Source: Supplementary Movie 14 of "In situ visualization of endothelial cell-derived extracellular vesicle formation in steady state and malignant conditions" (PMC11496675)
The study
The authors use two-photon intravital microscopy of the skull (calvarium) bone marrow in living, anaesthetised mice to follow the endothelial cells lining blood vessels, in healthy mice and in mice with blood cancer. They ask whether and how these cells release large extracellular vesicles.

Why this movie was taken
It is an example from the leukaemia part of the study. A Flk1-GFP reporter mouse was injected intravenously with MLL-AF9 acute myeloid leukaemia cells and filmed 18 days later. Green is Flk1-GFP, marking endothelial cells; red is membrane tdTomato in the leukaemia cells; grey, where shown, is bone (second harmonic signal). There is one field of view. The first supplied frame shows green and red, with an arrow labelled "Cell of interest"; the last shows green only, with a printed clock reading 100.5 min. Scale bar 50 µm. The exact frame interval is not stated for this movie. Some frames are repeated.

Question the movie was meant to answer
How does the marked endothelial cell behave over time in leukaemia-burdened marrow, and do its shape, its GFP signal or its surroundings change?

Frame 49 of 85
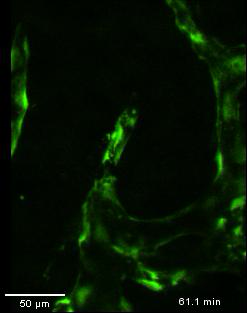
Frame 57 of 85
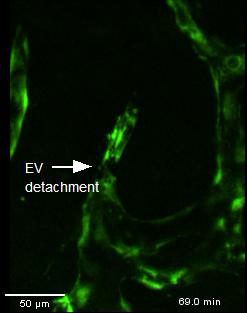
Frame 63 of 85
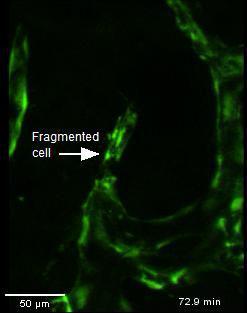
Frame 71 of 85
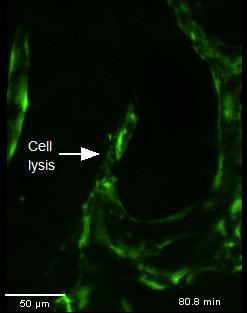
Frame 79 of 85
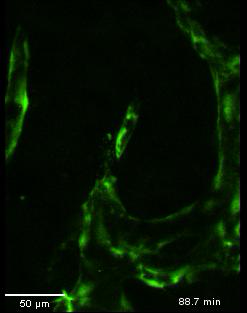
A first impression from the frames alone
Pieces labelled as fragments lose GFP together, so the cell may still have shared one cytoplasm until it ruptured. Seen: the wedge and outer strand look separate or barely linked from 72.9 to 78.8 min, yet both lose most of their GFP in the same roughly 2 min step. The inner spindle and outer knob keep theirs. Established: soluble GFP escapes through a torn membrane and equilibrates through open cytoplasmic bridges, whereas sealed fragments should empty independently. Inference: the apparent fragmentation may have been incomplete, with thin bridges joining the pieces until a single rupture drained them. The loss would then act as a natural continuity test that separates connected from sealed parts. Independent but synchronised lysis, or removal of the whole wall from the plane, remains possible.

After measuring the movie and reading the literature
Dying vessel cell's pieces fade together
In one event in one leukaemic mouse, two parts of a dying blood-vessel cell that had been labelled as fragmented lost about 70% of their green protein in the same two-minute step, but whether they were still one leaky cell could not be tested and the evidence is mixed.

The tests that would decide this finding cannot be run on a green-only, two-minute movie: exchange between the pieces, a rupture marker, and depth. Two indirect tests went against shared cytoplasm. The claim therefore concerns 1 event, and I narrow it to joint loss of signal.

The marked segment has an outer strip with a bright lower wedge and a bright upper strand, beside an inner spindle and a small knob. The movie labels it fragmented from 72.9 min and lysed at 80.8 min. Between 78.8 and 80.8 min the wedge fell to 34% and the strand to 29% of their values, the largest fall in either trace, and both then faded similarly. The knob and lower inner part kept their GFP; the spindle lost about 14%. Neighbouring vessels kept focus and brightness, and the knob moved by at most 0.3 px. The inner half gained far less than the outer half lost. A detector told nothing about the location found both patches, and found no such pair in 0 of 4 other movies.

The pieces were not cleanly separate in the image. A flat, dim link about 8 um long lay between them, brighter than lateral blur predicts. It mostly faded too. One thinned cell drained by one rupture fits this, and I rate it about 40%.

The evidence against is substantial. The spared knob and spindle had stronger optical links to the strand than the wedge did. Before the loss, wedge and strand signals did not vary together, and the link's fall was slower and depended on where its box was placed. Structures overlapping in depth can look joined. An estimate with assumed sizes also says that a neck thinner than about 0.3 um would drain too slowly. Detachment or a shift in depth, and separate lysis with a shared trigger, remain open, more so because the movie does not say whether it shows a slice or a projection.

The source paper reports the fragmentation and lysis, and says lysis loses GFP. Figs. 4 and 5 and Supplementary Figs. 4 and 9 give no timing for this event. The nearest paper, PMC5766835, saw endothelial breakage and debris in the same kind of marrow. What is left is a small observation: two labelled fragments lost GFP together while close neighbours did not. The cause, the rupture and the continuity are inferred. Fast stacks with a membrane marker, an impermeant dye and photobleaching of the wedge would settle it.

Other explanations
1. Outer wall detached, swept away or moved in depth (about 27%). For: the whole outer strip goes at once; whether Video 14 is a projection or a single 5-um slice is not stated, and most Supplementary Fig. 4 examples are single slices. Against: knob within 0.3 px, controls in focus, faint residue at the wedge site.
2. Separate compartments lysed in one step through a shared cause (about 22%). For: no prior co-variation, weak link, sampling cannot separate <2 min. Against: needs coincidence or a shared trigger, which was not seen.
3. Local contraction or rearrangement moving GFP inward (about 8%). For: lower inner part brightens 74 -> 84 -> 89, top knob 69 -> 81, spindle outline changes. Against: inner gain is much smaller than outer loss.
4. Bleaching, scaling, splice or global focus (about 3%). Against: control traces and identified repeats.

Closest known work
Nearest: PMC5766835 (opened, passages): Flk1-GFP marrow with AML; occasional endothelial breakage into small fragments, and 1-4 um GFP+ debris with an intact membrane. Same tissue and process; no joint emptying in the passages read.
PMC11496675 (opened; source): labels fragmentation and lysis of this cell; does not ask if the pieces were joined.
PMC4490561 (opened, passages): cultured apoptotic monocytes; untargeted GFP throughout beaded protrusions that later shear off. Same notion of linked pieces; different cell, no emptying test seen.
PMC12401683 (opened, passages): apoptotic bodies lyse under NINJ1 control (LDH, dextran); supports separate lysis.
PMC6288192 (opened, passages): apoptotic disassembly and secondary necrosis in cultured cells.
Left as new: the timing of loss in two labelled fragments relative to spared neighbours, in 1 event.

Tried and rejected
Optical link strength as a predictor of what is lost: failed. Pre-loss co-variation of wedge and strand: not found, r = -0.19. Link as lateral blur: rejected by the blur model; axial overlap could not be tested. Inward redistribution as main cause: rejected by inner/outer sums. Global focus or drift: rejected. One-step head start of the strand (121 -> 102 while wedge 86 -> 85): about one step SD, not claimed. Debris rise below the wedge (25 -> 32): no clearer than control fluctuation. Repeat in other movies: not found.

